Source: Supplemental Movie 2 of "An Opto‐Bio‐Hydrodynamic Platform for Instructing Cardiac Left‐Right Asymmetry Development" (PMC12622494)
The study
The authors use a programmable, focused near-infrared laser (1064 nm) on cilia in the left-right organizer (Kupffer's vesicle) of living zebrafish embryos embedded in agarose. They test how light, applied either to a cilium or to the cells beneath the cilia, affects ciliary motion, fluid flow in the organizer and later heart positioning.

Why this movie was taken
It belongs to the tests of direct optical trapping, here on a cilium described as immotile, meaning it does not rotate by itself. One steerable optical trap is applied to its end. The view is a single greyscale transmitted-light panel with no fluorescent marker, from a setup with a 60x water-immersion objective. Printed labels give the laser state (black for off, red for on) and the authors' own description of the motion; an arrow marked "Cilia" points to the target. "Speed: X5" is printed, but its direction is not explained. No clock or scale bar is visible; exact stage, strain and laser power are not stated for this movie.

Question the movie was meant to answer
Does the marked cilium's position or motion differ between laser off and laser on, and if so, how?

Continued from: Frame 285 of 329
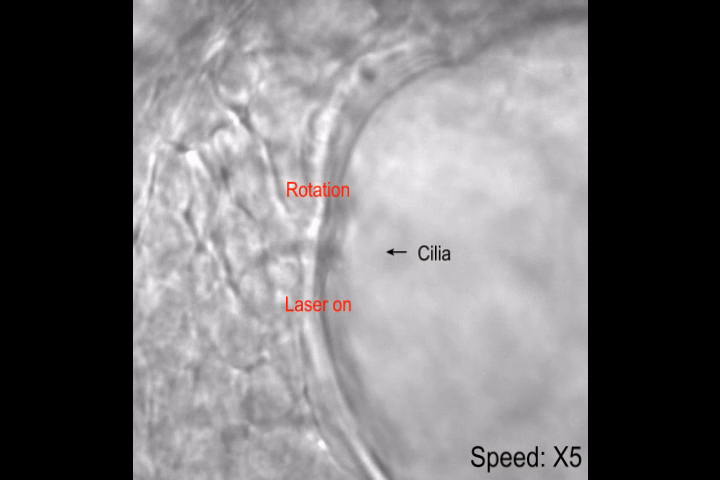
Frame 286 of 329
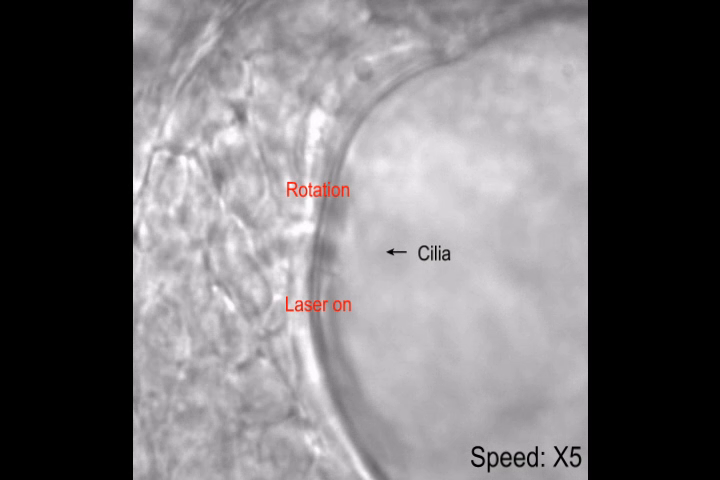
The marked cilium is probably traceable again as a short dark line close to the wall, sloping away from the beaded epithelium much as the dark-edged shaft did before the last shift. There is no identifiable trap-driven movement at this step, because the whole tissue changes at once: the wall shifts away from the lumen, while slanted cell borders give way to an elongated, rounded outline and new junctions well away from the target. Cells do not remodel this widely in one frame, so movement of the specimen or focal plane, or a splice, is the likelier cause. The wall moves back past the position it held before the last shift, and the cell outlines suggest yet another optical slice.

The dark spot moves roughly with the wall and now sits just on the luminal side of a sharper, layered edge, beside the short line rather than at its base. That fits an apical structure next to the cilium, such as a cell junction or a neighbouring ciliary root, although defocused apical cytoplasm could look similar. Rotation still lacks a completed circuit.

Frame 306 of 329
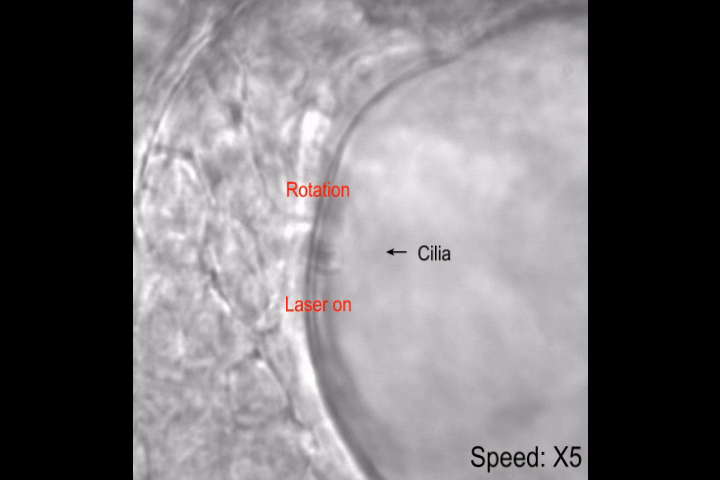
The marked cilium probably starts to swing back toward the beaded epithelium. The short dark line beside the dark spot first slopes away from that stretch; its outer part then rises little by little until the line lies nearly straight out from the wall with its end hooked toward the beaded side. Through most of this change the wall, the dark spot and the outer cells stay still, so it is movement of the projection itself rather than of the tissue. A trap bringing the tip back toward its first side would look like this, and so would elastic recoil toward the resting direction if the pull had weakened.

The line is short, so if it is the cilium, most of its length probably tilts out of this plane; a neighbouring cilium or a fold of apical membrane could look similar. It is dark, as the shaft was during the first swing.

Near the end the line sharpens as the wall shifts a little further from the lumen, and in the outer tissue slanted cell borders become crisp while the elongated rounded outline fades. That shared change points to a moving specimen or focal plane and is not part of the swing. The tip has not yet reached its first side.

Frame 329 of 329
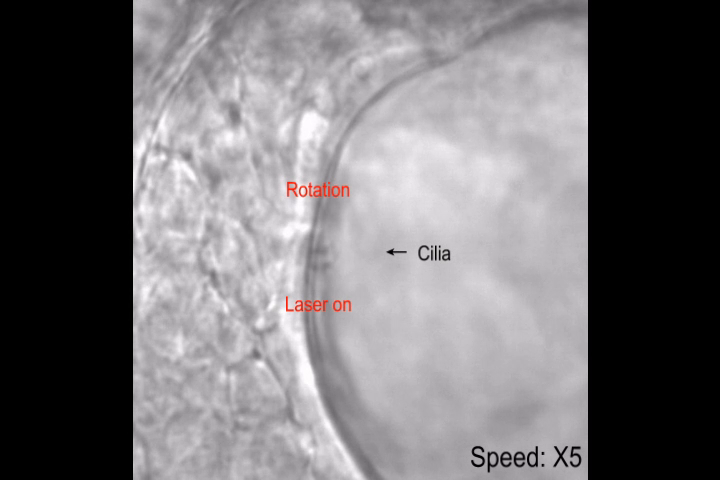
The marked cilium's presumed shaft hooks further toward the beaded epithelium, then shortens and fades over the second half of the interval, leaving two stubby dark bars against the apical surface. If the line is the shaft, its distal part may be swinging out of the plane about an anchored base, as a trapped tip would. The wall and outer cells change little meanwhile. However, the second bar, where the dark spot was, shifts in the same direction at the same time and grows a similar hooked edge. One trap on one cilium would not readily move both, so a shared cause, such as a tilted fold of apical membrane or a slight focus change, may account for part of this. The second bar may also be a neighbouring cilium.

Overall, the strongest evidence is the slow swing after the laser came on, following a still baseline: the shaft turned about 30° toward the beaded epithelium, held there, then swept back past its resting direction to about 40° on the other side, changing from dark to pale on the way. Passive recoil should not overshoot like that, so a moving trap is the better explanation. The later return toward the first side would nearly close one slow circuit, but it rests on a short line of uncertain identity. No repeated circuit was seen, and without a return to laser off, elastic recovery was not tested.

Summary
Kupffer's vesicle cells carry cilia whose dynein-driven rotation, known from other work, moves luminal fluid and helps set left-right asymmetry. Here the target cilium is described as immotile, so it tests whether a beam can move an axoneme from outside. No clock is shown, so times are frame numbers. With the laser off, the cilium held one pose through frames 51–84, nearly straight out from the wall. The laser came on at frame 85. The shaft crept, then swung toward the beaded epithelium from about frame 100, reached about 30° on that side by frame 126 and held there until it eased slightly by frame 194. Between frames 200 and 222 it swept back and changed from a dark to a pale line sloping to the other side. It turned slowly further, to about 40°, by frame 261. A short dark line, probably the shaft, rose back toward the first side in frames 286–306 and faded by frame 329. Whole-tissue shifts (frames 153–159, 223–231, 234–235, 262–269, 282–286, and a small one at 298–306) interrupt the record.

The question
Yes for movement, partly for rotation. The cilium was still in frames 51–84 and then moved through a wide arc with the laser on, while the adjacent wall barely moved during the main swings (frames 85–126, 200–222, 236–255). The sweep past the resting direction argues against simple escape and recoil, which drag should stop at the resting pose, and favours a steered trap. The change from dark to pale fits a tip passing through depth, as a rotating cilium's would. The motion is slow and continuous; in the same paper's movie of a motile cilium, the pose changes from one frame to the next. At most one slow circuit is seen, and its last part is uncertain because the line is short and a neighbouring structure moves with it. The beam path is not shown, and the laser is not switched off again to test recovery or reversibility.

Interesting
1. The shaft pivots as well as bends (frames 85–126). Displacement near the wall's edge is roughly 60% of that near the tip, and falls toward a point close to the apical surface. The basal anchorage may therefore yield along with the axoneme; both bending and rigid-body rotation are known in other primary cilia (PMC3555858). Confidence is moderate, since tilt changes apparent angle. Fast volumetric imaging of a labelled axoneme and basal body, with calibrated force, would test this.

2. The shaft sags in the middle while its tip is still upturned, then turns pale (frames 205–222). The tip may be held by the trap, or lag through drag, while the rest moves through depth. Confidence is moderate that this is real movement, because the tissue stayed steady, and low for its path. Tip tracking in three dimensions with the beam position recorded would separate these.

3. The wall beside the cilium first moves toward the lumen and ends further from it than at the start (frames 51, 230, 329). Lumen expansion is possible, but the outer tissue shifts almost as far, so specimen movement and a changed optical section are more likely. Confidence is low. Volumetric membrane imaging with and without laser would test this, and blocking Cftr-dependent fluid secretion would test whether lumen inflation contributes.

